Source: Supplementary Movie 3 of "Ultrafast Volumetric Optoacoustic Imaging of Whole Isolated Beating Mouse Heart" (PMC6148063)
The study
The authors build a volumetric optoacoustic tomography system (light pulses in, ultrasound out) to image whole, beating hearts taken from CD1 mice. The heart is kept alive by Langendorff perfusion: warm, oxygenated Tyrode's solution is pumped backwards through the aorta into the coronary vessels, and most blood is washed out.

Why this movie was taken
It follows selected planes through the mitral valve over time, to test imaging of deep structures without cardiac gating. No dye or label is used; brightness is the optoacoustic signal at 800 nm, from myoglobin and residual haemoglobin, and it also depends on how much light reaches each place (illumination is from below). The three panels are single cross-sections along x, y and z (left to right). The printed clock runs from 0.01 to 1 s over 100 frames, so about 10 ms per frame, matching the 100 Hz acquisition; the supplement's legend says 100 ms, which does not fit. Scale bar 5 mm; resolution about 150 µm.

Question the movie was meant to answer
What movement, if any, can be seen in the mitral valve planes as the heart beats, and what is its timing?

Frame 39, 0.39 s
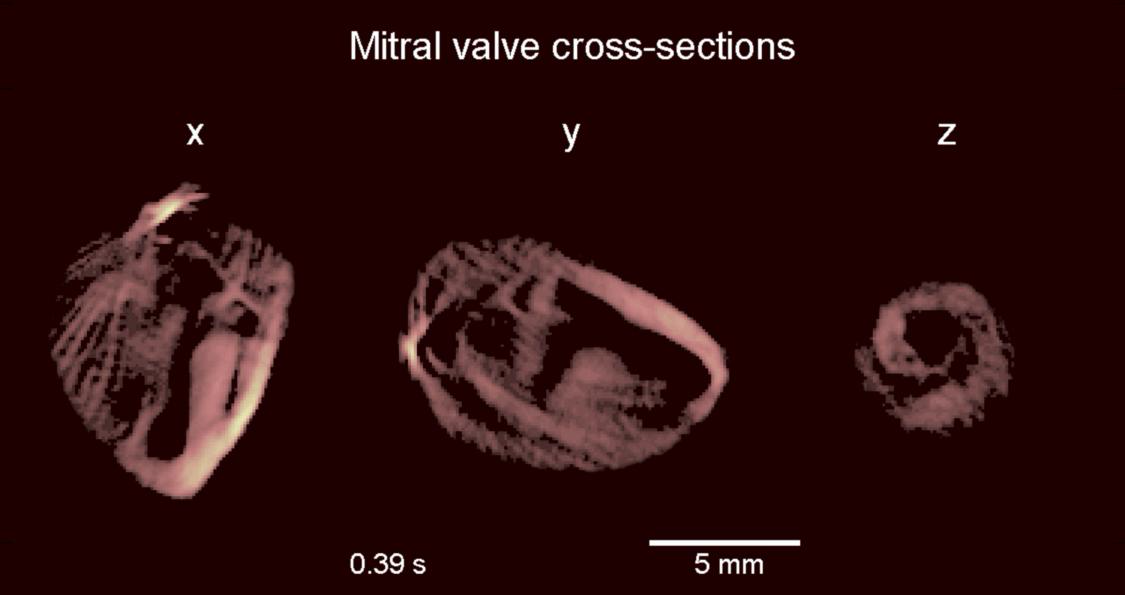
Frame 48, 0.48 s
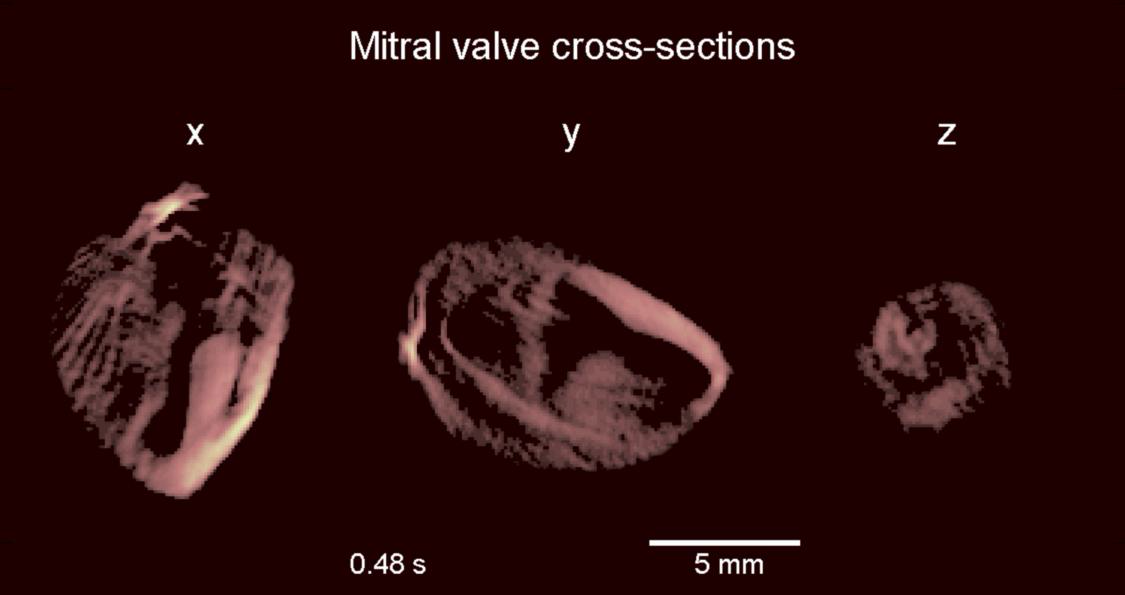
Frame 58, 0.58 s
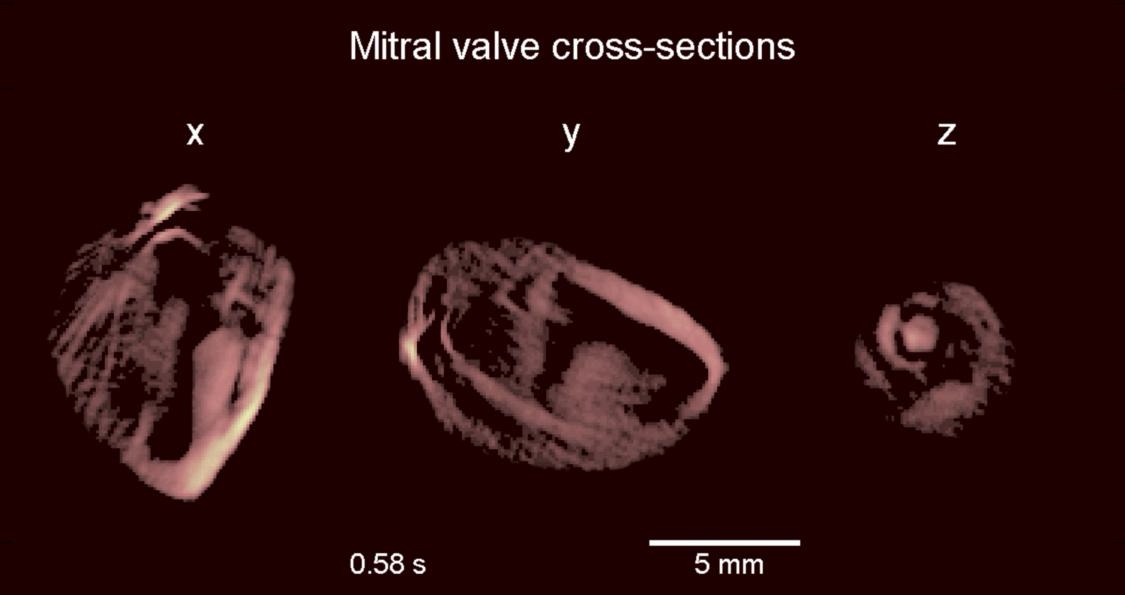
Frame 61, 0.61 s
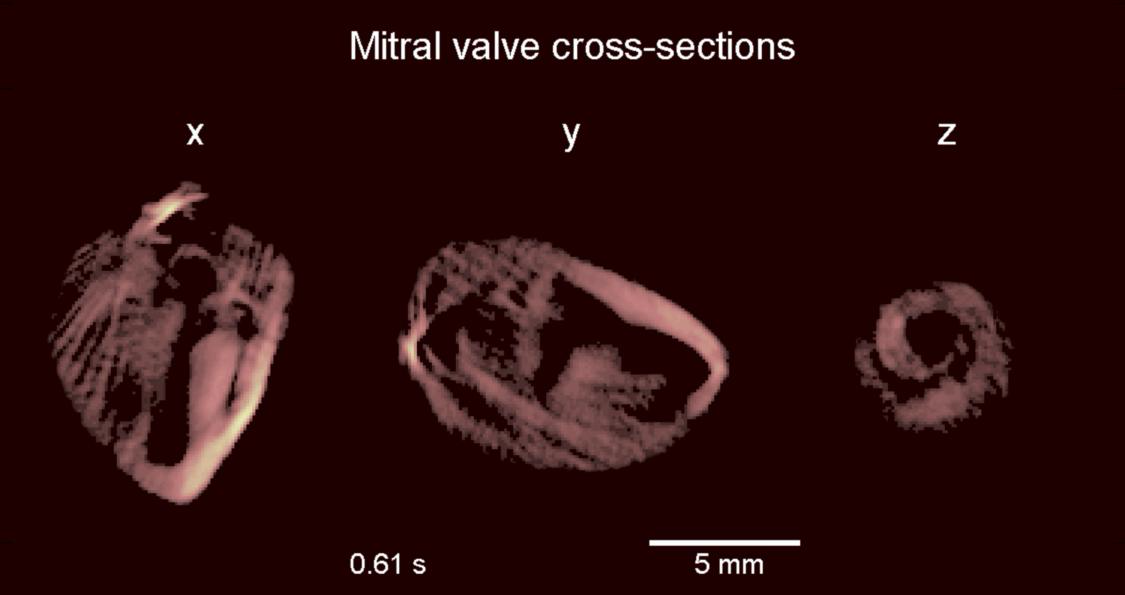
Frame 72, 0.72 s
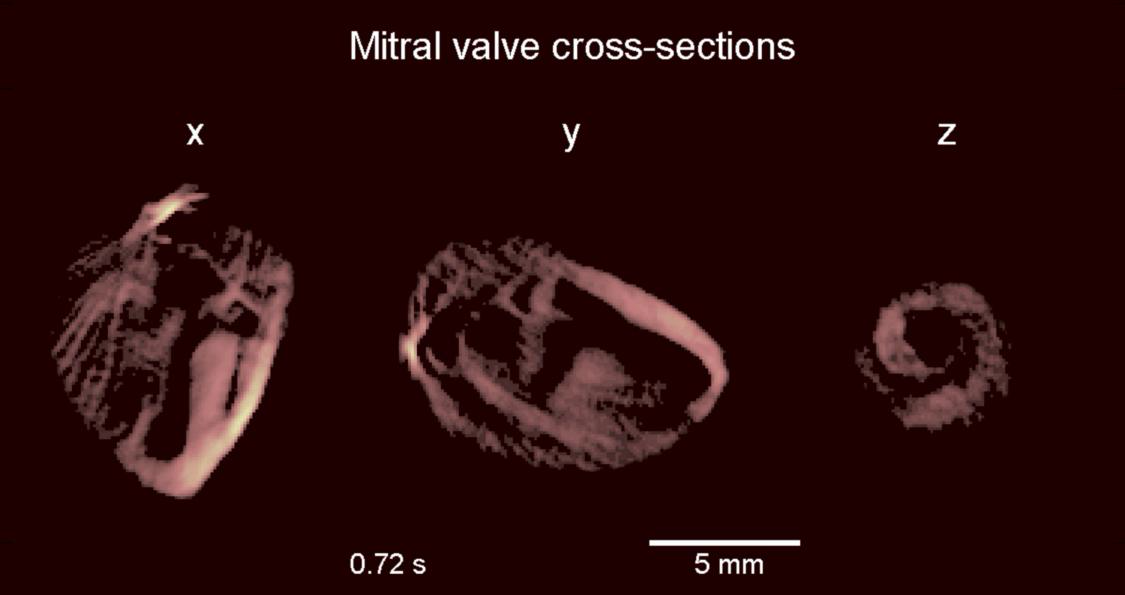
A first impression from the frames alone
The round knot comes just before the curl on the way in and just after it on the way out, as a dome-shaped sheet crossing the plane would do. Frames: the z lumen is open at 0.43 s, holds a compact disc at 0.46 s and an open U-shaped curl at 0.48–0.49 s. On the way out it shows a curl at 0.57 s, a disc at 0.58 s and an open lumen at 0.60 s. In both disc frames x shows a smooth arch close to the base. Inference: a fixed plane cuts the crown of a convex sheet as a disc and its deeper part as a ring or curl, so a leaflet dome crossing toward the base and back gives this mirrored order. A solid papillary tip would more simply stay a disc. The notes treat the knot as unidentified; this geometry favours a leaflet. The first and third cycles show no disc, which a half-frame sampling offset could explain.

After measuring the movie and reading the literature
Round spot is a valve-like sheet seen face-on
In one of three heartbeats recorded, a round spot that appears for a single frame at each end of the contraction is a thin valve-like sheet cut face-on, and its turn into a curl comes with a change in the sheet's shape and attachment rather than a simple passage of a dome through the image plane.

The limits come first. The disc occurs in 1 of 3 beats (2 of 6 systolic edges) of one heart, and the decisive test, re-slicing the volumes or phase-binning the 10-s recording, cannot be run from the movie.

What is there. The first reader's sequence is real. A filled disc appears in 2 of 100 frames, 46 and 58, at the two edges of cycle 2; the other 35 systolic frames show the curl. The discs match each other (r=0.95), while suture and wall brightness are steady.

What it is. The panels are slices of one volume, so I matched line profiles over all frames. The z row through the disc is the x row at the top of the basal arch (0.98 raw, 0.94 de-meaned). The disc is the arch seen face-on, in 2 of 2 disc frames. The space below is dark in x and the arch is thin in x and y. This supports a sheet and speaks against a papillary tip.

Where the reading fails. A simple dome should keep travelling after the disc. Instead the sheet snaps about 0.5 mm toward the base and its crown stays at the plane for 12-13 frames. The curl crown is 0.025-0.04 mm nearer the base, which is the predicted direction and lies outside the spread of curl frames, but is far below sheet thickness. Sliding the disc-frame arch rigidly barely improves its match to the neighbouring curl frame (0.908 to 0.911; 0.901 to 0.904), and the best shift has the wrong sign. The left attachment and the shoulder change instead. Tilt and out-of-plane motion were not tested, and the cause of the change is unknown.

Why one beat. Matching the ventricle alone places frames 46 and 58 between the frames sampled in cycles 1 and 3. The reader's half-frame explanation is supported, but beat-to-beat variation remains possible. The state lasts under 20 ms directly, and under about 10 ms only if beats are identical.

What is known. The paper labels the arch mitral and shows its two-state motion and closing transient (Fig. 3). It does not report the disc, its return, or the shape change; Figs. 1 and 2 and the supplement add nothing on these. Mitral leaflets are known to reshape during systole in people (PMC5946441).

Open. The sheet lies about 0.8 mm below the aortic suture band, so an outflow structure is possible. An isovolumic reading is not established: the pulmonary region already looks systolic in both disc frames, and a neighbouring strand does not follow one order after folding.

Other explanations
1. Dome translating through the plane (first reader). For: mirrored order at 2 of 2 edges of cycle 2; the curl crown is 0.025-0.04 mm nearer the base, outside the range of 35 curl frames. Against: shift far below the sheet's 3-5 voxel thickness and the 150-um resolution; rigid translation does not reproduce the curl shape and prefers the wrong sign; shoulder columns 41-44 move 0.3-0.7 voxel away from the base while the crest moves toward it, and the left attachment switches. A tilting dome was not tested. About 15%.
2. Solid papillary tip. Against: thin sheet in x and y, dark lumen below. About 2%.
3. Limited-view reconstruction: a smooth sheet may look brighter than a kinked one. For: brightness is about 55% higher than in the adjacent curl frame with almost no displacement. Against: the shape differs too and recurs at r=0.95. About 15% as the main cause of brightness; not tested.
4. Blended or spliced frames. One laser shot per volume, no averaging. About 2%.
5. Aortic-root, outflow-wall or semilunar structure instead of mitral. The sheet is about 0.8 mm below the suture band tying the aorta, and Fig. 1A draws the aortic valve below the suture. About 30%; not tested.
6. Beat-to-beat difference rather than sampling phase. With n=1 of 3 beats it cannot be excluded. About 25%.

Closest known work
PMC6148063 (opened): nearest, same data. Same: arch labelled mitral, binary motion, a closing transient. New here: the disc as that arch face-on, its return at the end of systole in 1 beat, and the shape change. 
PMC5946441 (opened, passages): human 3D echo; leaflet areas and tenting change within systole, tenting falling in early systole. Same general kind (closed mitral leaflets reshape during systole); differs in species, scale, time resolution, and no brief smooth state. 
PMC9815149 (opened, passages): Langendorff rat heart, X-ray at 1 ms; passages found do not treat mitral leaflet motion and state the aortic valve is kept shut. 
PMC11165471 (opened, passages): optoacoustic embryonic heart with isovolumic phases in systole; no leaflet shape in the passages found. 
PMC10663365 (opened, passages): Langendorff mouse heart, LV balloon; no valve imaging in the passages found. 
PMC13007600 (title only): leaflet billowing in human disease. 
Searches covered titles and abstracts only.

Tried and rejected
Against my own reading: the curl crown is 0.025-0.04 mm nearer the base than the disc crown, as a dome would give. Most of the x arch is alike in disc and curl frames (unshifted r=0.90-0.91), so the shape change is modest. Isovolumic test: the paper's pulmonary region in y is already systolic-like in 46 (0.79) and 58 (0.78), against 'all valves shut'. The upper-left strand in y is intermediate to diastolic-like in 46 (0.33) and 58 (0.38), but 25 and 92, later in phase than 58, read systolic-like (0.86, 0.80), so the folded order is not monotonic and favours either a transient or beat-to-beat variation. The ventricle phase fit scatters by up to about 1 frame in some frames (55, 57) although 46 and 58 agree between cycles to 0.3. Thresholded z disc area merges with the wall crescent, replaced by line widths. Movie 1 fly-throughs: no disc identified, phase unknown. Matching Fig. 3C tiles to movie frames by eye: inconclusive.

